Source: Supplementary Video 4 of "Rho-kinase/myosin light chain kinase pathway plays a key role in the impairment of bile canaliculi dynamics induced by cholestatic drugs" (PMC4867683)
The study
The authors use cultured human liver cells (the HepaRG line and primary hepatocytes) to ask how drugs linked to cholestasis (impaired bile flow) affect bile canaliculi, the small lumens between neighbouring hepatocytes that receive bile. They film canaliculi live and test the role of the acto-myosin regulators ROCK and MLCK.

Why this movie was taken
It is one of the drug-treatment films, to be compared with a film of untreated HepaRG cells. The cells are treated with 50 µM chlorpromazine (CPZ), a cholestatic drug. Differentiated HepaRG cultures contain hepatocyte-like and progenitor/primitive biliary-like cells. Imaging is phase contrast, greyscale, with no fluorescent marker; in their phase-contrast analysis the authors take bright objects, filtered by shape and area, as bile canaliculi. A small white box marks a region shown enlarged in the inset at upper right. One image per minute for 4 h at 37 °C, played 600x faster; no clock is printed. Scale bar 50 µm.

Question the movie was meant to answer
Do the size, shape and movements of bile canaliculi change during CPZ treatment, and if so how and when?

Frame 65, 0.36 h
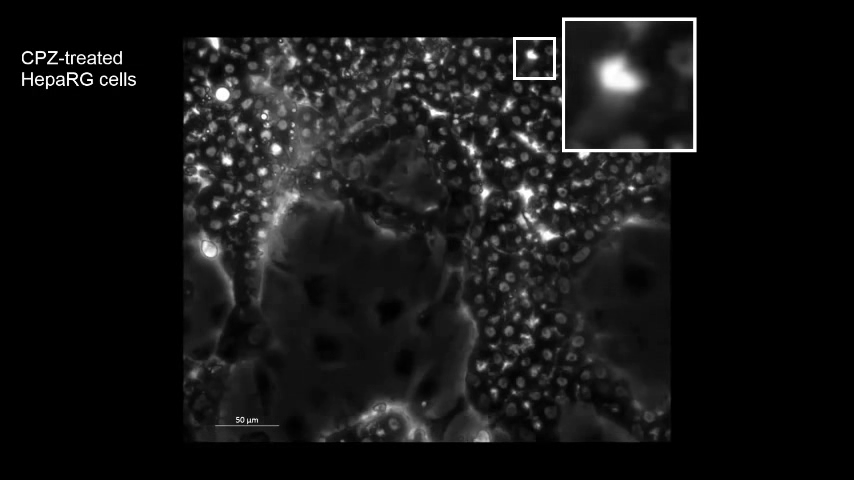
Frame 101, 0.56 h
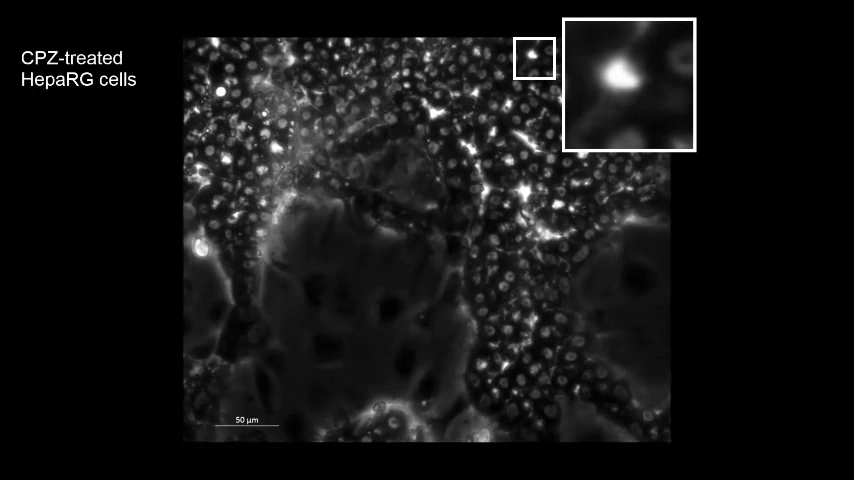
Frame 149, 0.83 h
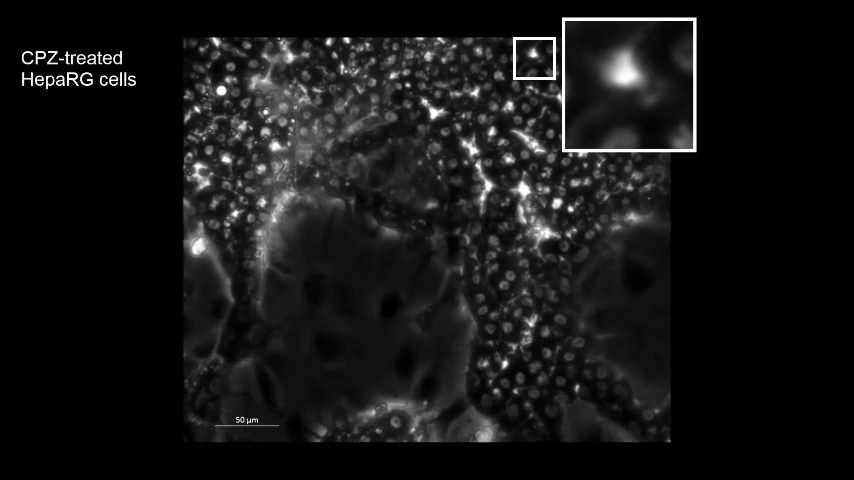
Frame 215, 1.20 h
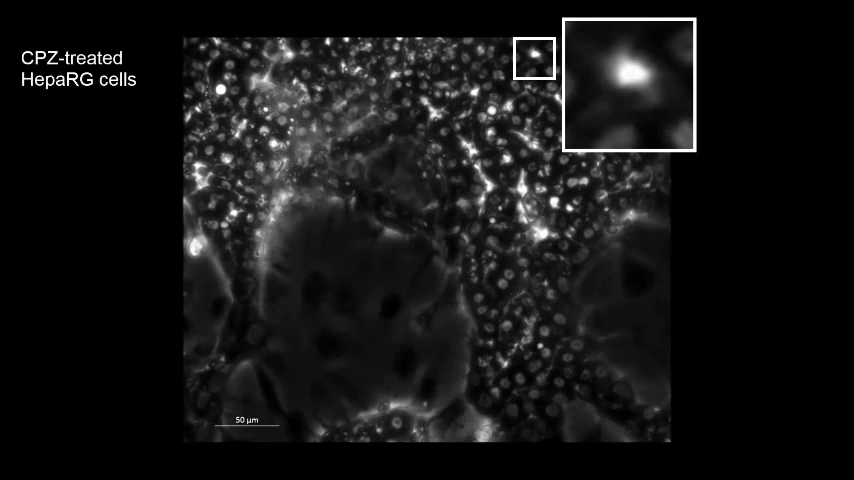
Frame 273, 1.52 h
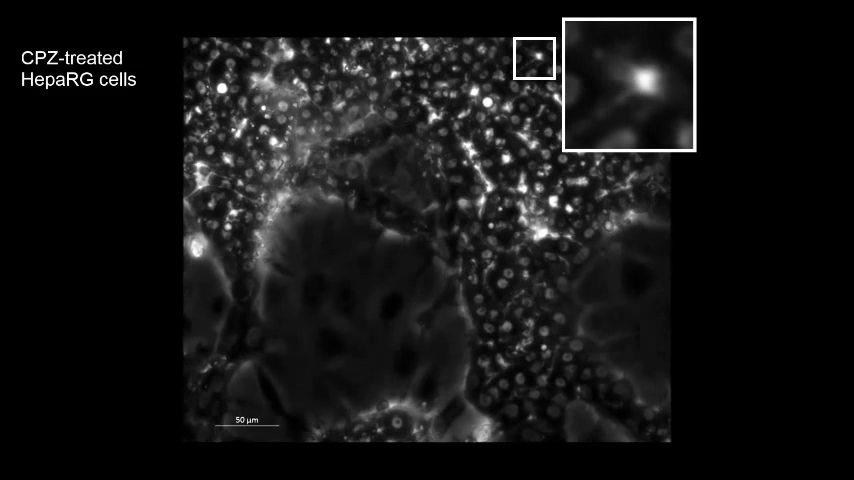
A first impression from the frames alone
Two lumens that narrowed and refilled later collapse into specks within minutes. Seen: each narrows and regains size, then breaks into a persistent scatter of specks (2.27-2.42 h and 3.64-3.73 h). The second first shows a dark centre and a broken ring, while its neighbour stays bright. Inference: a pinched but still secreting lumen could build pressure until its seal or wall fails, or its membrane could be taken up as vesicles. A dying, blebbing cell could look the same. Two cases make this a lead and not a rule.

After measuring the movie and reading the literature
Two drug-squeezed bile pockets refill, then abruptly empty
In one film of liver cells given chlorpromazine, two tiny bile pockets shrank, slowly regained their size and then broke into specks within minutes, and one of the two partly refilled and broke up again, although the paper describes treated pockets as inert.

What could not be tested comes first. Phase contrast cannot show whether a bile pocket leaks, is cut into vesicles or is lost with a dying cell, and there is only one chlorpromazine film. It shows the same field as the untreated film, so drug and time in the chamber are confounded. The one testable prediction, that refilling foretells collapse, failed: of 10 objects that narrowed and regained their signal, 2 collapsed and 8 did not.

The observation itself holds. Lumen A, above the star-shaped lumen, fell to about half its area, regained nearly all of it, and broke into specks in about ten minutes from 2.26 h. Lumen B, in the adjacent pair, shrank to under a third, grew past its starting size, became a broken ring and fell to specks at about 3.65-3.71 h while its neighbour stayed bright. These are 2 of 41 objects followed. Field brightness was flat, which argues against focus or scaling.

Two further events were found. A's specks merged into a lumen of about half the former signal, which vanished in one image step at about 3.57 h. A third site, speckled early, became a bright body and broke up as fast at 3.23 h. That makes four break-ups at three sites, and one repeat. In the untreated film A and B never lost more than 8% in ten minutes. Strict censuses found nothing in the untreated or fasudil films, but recovered only two of the four known events. A looser one recovered three, and gave two untreated hits, one a moving body and one not viewed.

The best reading, at about even odds, is a closed lumen that still gains fluid and fails suddenly. A patch about 13 µm from A brightened as A first emptied. Much speaks against escaped fluid: the patch later resembles a nucleus, the line beside it did not fade, A's second loss brought only a slow rise, and B's surroundings brightened nowhere comparable. B also doubled without drug, so slow filling is not a drug effect. Vesicle formation and cell death remain open, though A's refilling for about an hour is hard to square with death at its first loss.

The paper calls treated canaliculi inert and plots one that mainly declines. The nearest paper opened shows junction disruption in HepaRG with entacapone over two days. What is left as new is the minute-scale break-up at three sites and a single lumen that refilled and broke up again.

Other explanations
Apical membrane pinched into vesicles or inward blebs (about 20%). For: round specks; B's broken ring; B's specks keep 40% of the signal. Against: A's second loss and the third site took one image; A's specks re-merged in place. Untested without a membrane marker.
Dying or blebbing cell (about 20%). For: a bright enlarging body beside A at fr 679-717, after its second loss; cell-height or nuclear change beside A. MTT viability at 50 µM is normal only as a culture average. Against: A refilled for about 64 min after its first loss. B and the third site are open.
Ordinary contractile discharge into a connected canaliculus (about 10%). For: the paper reports such discharge in untreated cells. Against: A and B never lost more than 8% in 10 min untreated.
Focus, drift or splice (about 2%): stable field brightness and neighbours argue against it.

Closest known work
Nearest opened: PMC8272035 (passages). HepaRG time-lapse with entacapone; canaliculi dilate, then constrict over 48 h with tight-junction disruption and apoptosis. Same: drug-altered lumen size and junction failure in HepaRG. Left as new: minute-scale break-up into specks under CPZ (4 events, 3 sites), and one lumen that refilled and broke up again.
PMC9930133 (passages): fluid injected into canaliculi causes dilation, then inward blebs at about 20% diameter gain; cites Gupta et al. 2017 (not opened) on cortex rupture and regurgitation. Same: pressure-driven wall failure. Differs: pressure imposed, not CPZ.
PMC6694703 (abstract only): apical membrane ruptures in obstructive cholestasis.
PMC4867683 (source): CPZ constriction and loss of rhythm, not this event.

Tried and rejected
Prior refilling predicts collapse: came out against. Taking objects in the a check table that fell to 75% or less of starting signal and later regained at least 90% (leaving out three rows where the tracker locked onto a passing sphere), 10 qualify and only 2 (A, B) then lost 60% or more in 10 min; 8 did not. The rows were not hand-curated. The third site had speckled before it filled.
Dim object 286,90 (fr 47-81): found by the strict census, fades and fragments over about 10 min, without prior narrowing; a possible CPZ collapse without refilling, which also speaks against the rule.
Object 218,209 (fr 617): small mobile body, not a clear lumen.
Speckled ring in the untreated film (fr 217-385): forms over tens of minutes, so specks alone are not drug-specific.
Nucleus trace control failed (tracker jumped to A); A's tracker values after about fr 690 belong to a neighbouring body.

